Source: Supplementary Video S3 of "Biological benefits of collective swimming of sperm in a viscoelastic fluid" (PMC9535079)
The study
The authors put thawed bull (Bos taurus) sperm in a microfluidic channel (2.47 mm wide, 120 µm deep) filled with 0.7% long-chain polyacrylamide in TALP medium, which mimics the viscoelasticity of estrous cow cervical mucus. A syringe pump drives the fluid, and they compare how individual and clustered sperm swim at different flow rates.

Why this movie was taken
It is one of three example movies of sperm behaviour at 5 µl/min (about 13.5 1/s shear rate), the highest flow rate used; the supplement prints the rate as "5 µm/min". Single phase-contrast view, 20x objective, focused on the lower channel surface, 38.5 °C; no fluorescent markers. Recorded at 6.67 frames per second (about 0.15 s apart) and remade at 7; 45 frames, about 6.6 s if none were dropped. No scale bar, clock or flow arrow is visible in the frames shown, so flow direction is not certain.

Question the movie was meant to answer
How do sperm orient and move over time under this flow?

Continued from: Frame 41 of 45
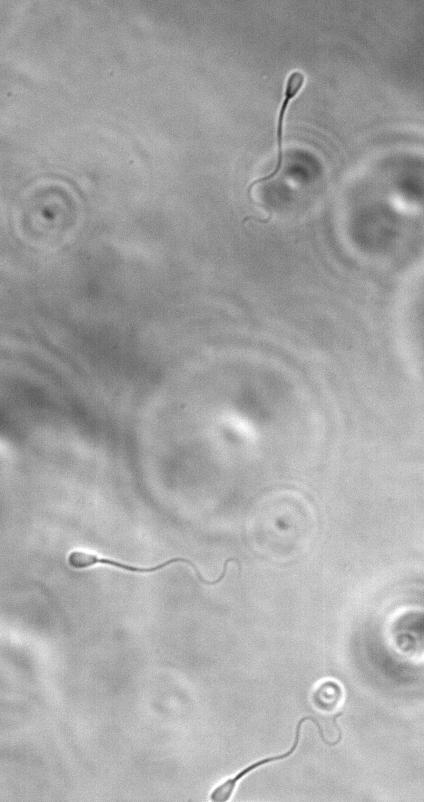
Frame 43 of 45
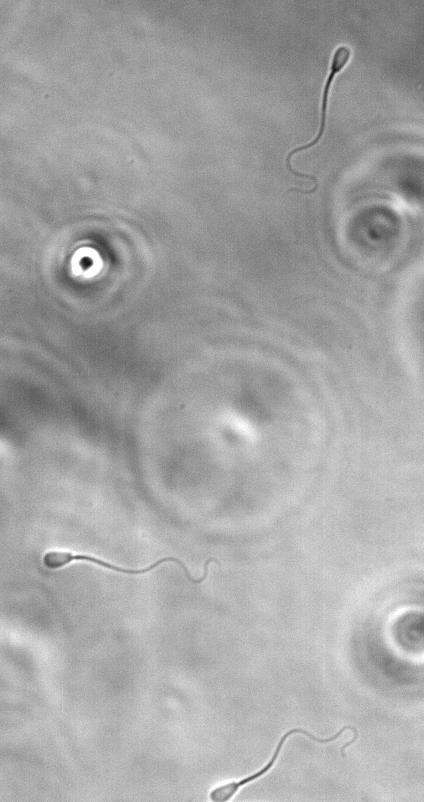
The first sperm is still carried downstream, but its turn has slowed. Over 0.3 s its head slips about 1.7 lengths while crossing 0.9, near 50 µm/s downstream for a 9 µm head, and its main tail bend slips nearly as far. Its head angle and overall axis now change by only a few degrees, so most of this is drift plus some downstream thrust. The distal tail first loosens, then stays tightly folded.

The second sperm gains about 0.9 lengths upstream. Its bends reverse sides after one frame and partly return after two, so slow sampling is catching well-separated beat phases. The two shifts are not equal, one near half a cycle and one nearer a third, so no beat frequency can be read from them.

The fourth sperm's head stays within a small fraction of its length while swinging toward upstream, and its tail keeps beating. Its body axis has also edged back toward upstream, opposite to its earlier turn. Swivelling about a nearly fixed head, with flow swinging the tail downstream, fits a brief hold at the wall.

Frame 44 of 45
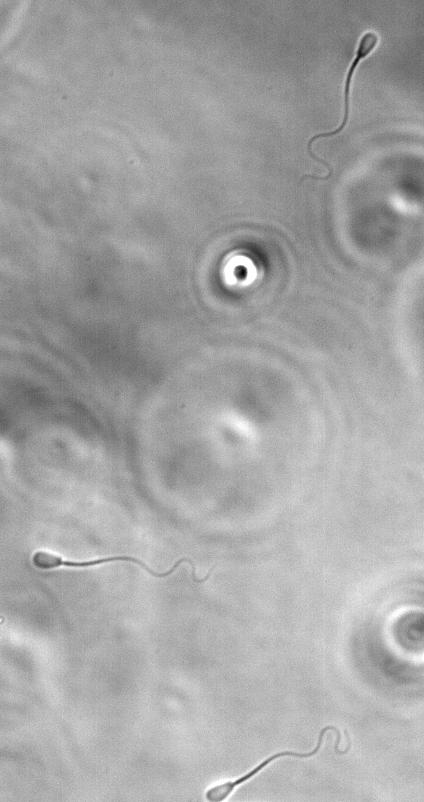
The first sperm keeps losing ground to the current. Its head slips about one length while crossing half a length, near 60 µm/s downstream for a 9 µm head. The main tail bend slips about 0.8 but the tip only about 0.4, so the cell is mostly being carried, with some rotation. The head tilts several degrees further downstream and the body axis only about 3-4°; the difference is probably yaw over a slow turn.

The second sperm still gains about 0.4 lengths upstream. Its bends have switched sides again and its head swings with them, as expected from yaw against an active beat. This step is close to half a cycle, but earlier steps differed, so its true frequency stays unknown.

The fourth sperm's head edges upstream by perhaps 0.15 lengths as its distal tail refolds. If it was held at the wall, the hold may be loosening, but the shift is barely measurable.

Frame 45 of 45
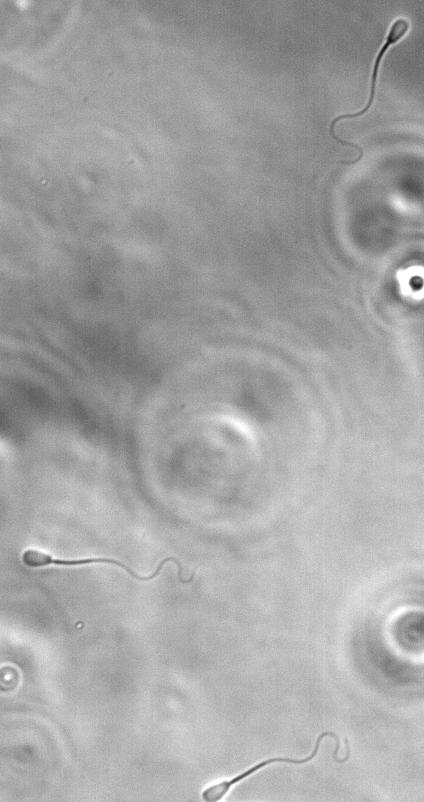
The first sperm ends the movie giving way to the current. Its head slips about 1.1 lengths downstream while crossing 0.5, near 65 µm/s downstream for a 9 µm head, and its tail bends follow in nearly unchanged order. Head and axis tilt another 4° or so, so it approaches the third sperm's fate: thrust added to drift.

The second sperm gains about 0.4 lengths upstream, but this time its bends keep their sides and sit only slightly closer to the head. After the large shifts of the previous frames, such a small one shows that the beat or the frame timing varies.

The fourth edges upstream about 0.15 lengths again with little change in tail shape, modestly favouring slow release from a possible hold.

Across 45 frames, one cell holds upstream, one turns through it, and two rotate downstream. In this small sample, flow governs drift while heading probably depends largely on each cell's own turning.

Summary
Each sperm swims by dynein-driven flagellar bending while flow carries it downstream. Drifting particles reveal the flow direction, and their different speeds fit slower fluid near the wall. The first sperm starts obliquely upstream and makes headway to about 1.2 s, then swims mainly across the flow. From about 2.5 s it slips back, and by 5.6 s it has tipped past straight-across; in the last 0.9 s it loses ground at nearly 60 µm/s, assuming a 9 µm head. The second enters at about 2 s and keeps within roughly 15° of upstream to the end (6.6 s), gaining about 28 µm/s on average. The third enters at about 2.3 s, crosses the flow, rotates downstream and leaves headfirst by about 5.1 s. The fourth enters near 3.5 s, faces upstream at 4.5 s, then turns past it, and from about 5.4 s its head nearly stalls at the field's edge. Blurred bodies that cross the stream, two of them also edging upstream and one carried downstream, are probably sperm near the opposite wall. Tails generally stay straighter near the head and bend most distally, as expected in a viscous, mucus-like medium.

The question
The movie answers partly. Sperm do not share one stable orientation over these seconds. Frames 15-45 show one cell holding near-upstream. Frames 22-31 show the third rotating downstream and frames 27-36 the fourth turning up to and through upstream, each at about 60° per second; the first turns from upstream to downstream far more slowly, about 14° per second. Heading then shapes progress: upstream-facing cells gain ground, cross-stream cells drift at about 40 µm/s, and the downstream-facing cell travels fastest, near 85 µm/s. Rheotactic alignment is therefore possible here but not universal or necessarily lasting. Four in-focus cells, several seen only briefly, cannot give population behaviour. Cell height is unknown, no other flow rate is shown for comparison, and no cluster appears.

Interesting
First, the cells turn in opposite senses: the first clockwise in this view, the third and fourth counterclockwise. In bull sperm whose rolling is suppressed by polyacrylamide, asymmetric beating produces circling, and an occasional roll reverses its sense (PMC8387022). That may explain the two senses here, but I am sure only of the turns. The first sperm's proximal bend lies mostly on one side, yet it reverses for several frames while the turn goes on, so the sampled shapes do not predict the steering. High-speed imaging of beat asymmetry and head face, with and without flow, would test it.

Second, the heads keep showing their broad face in the frames shown, which fits suppressed rolling. The same study found that viscoelasticity suppresses rolling more than viscosity does, and that non-rolling cells respond less to flow. I am moderately unsure here, because slow sampling could miss rolls. Filming above 200 frames per second at this flow would show whether the steady upstream cell rolls and the turning cells do not.

Third, the fourth sperm's head stays within about 0.2 of its length in frames 38-43 while its tail beats, then edges upstream. Flow cannot cancel cross-stream thrust, and its axis meanwhile swings some 14° back toward upstream, against its earlier turn, as if shear were pulling the tail of a held cell. Brief wall adhesion is therefore plausible, with moderate confidence because the head tip lies at the field's edge. Recentring such cells and comparing non-stick with oviductal-glycan-coated surfaces would test it.

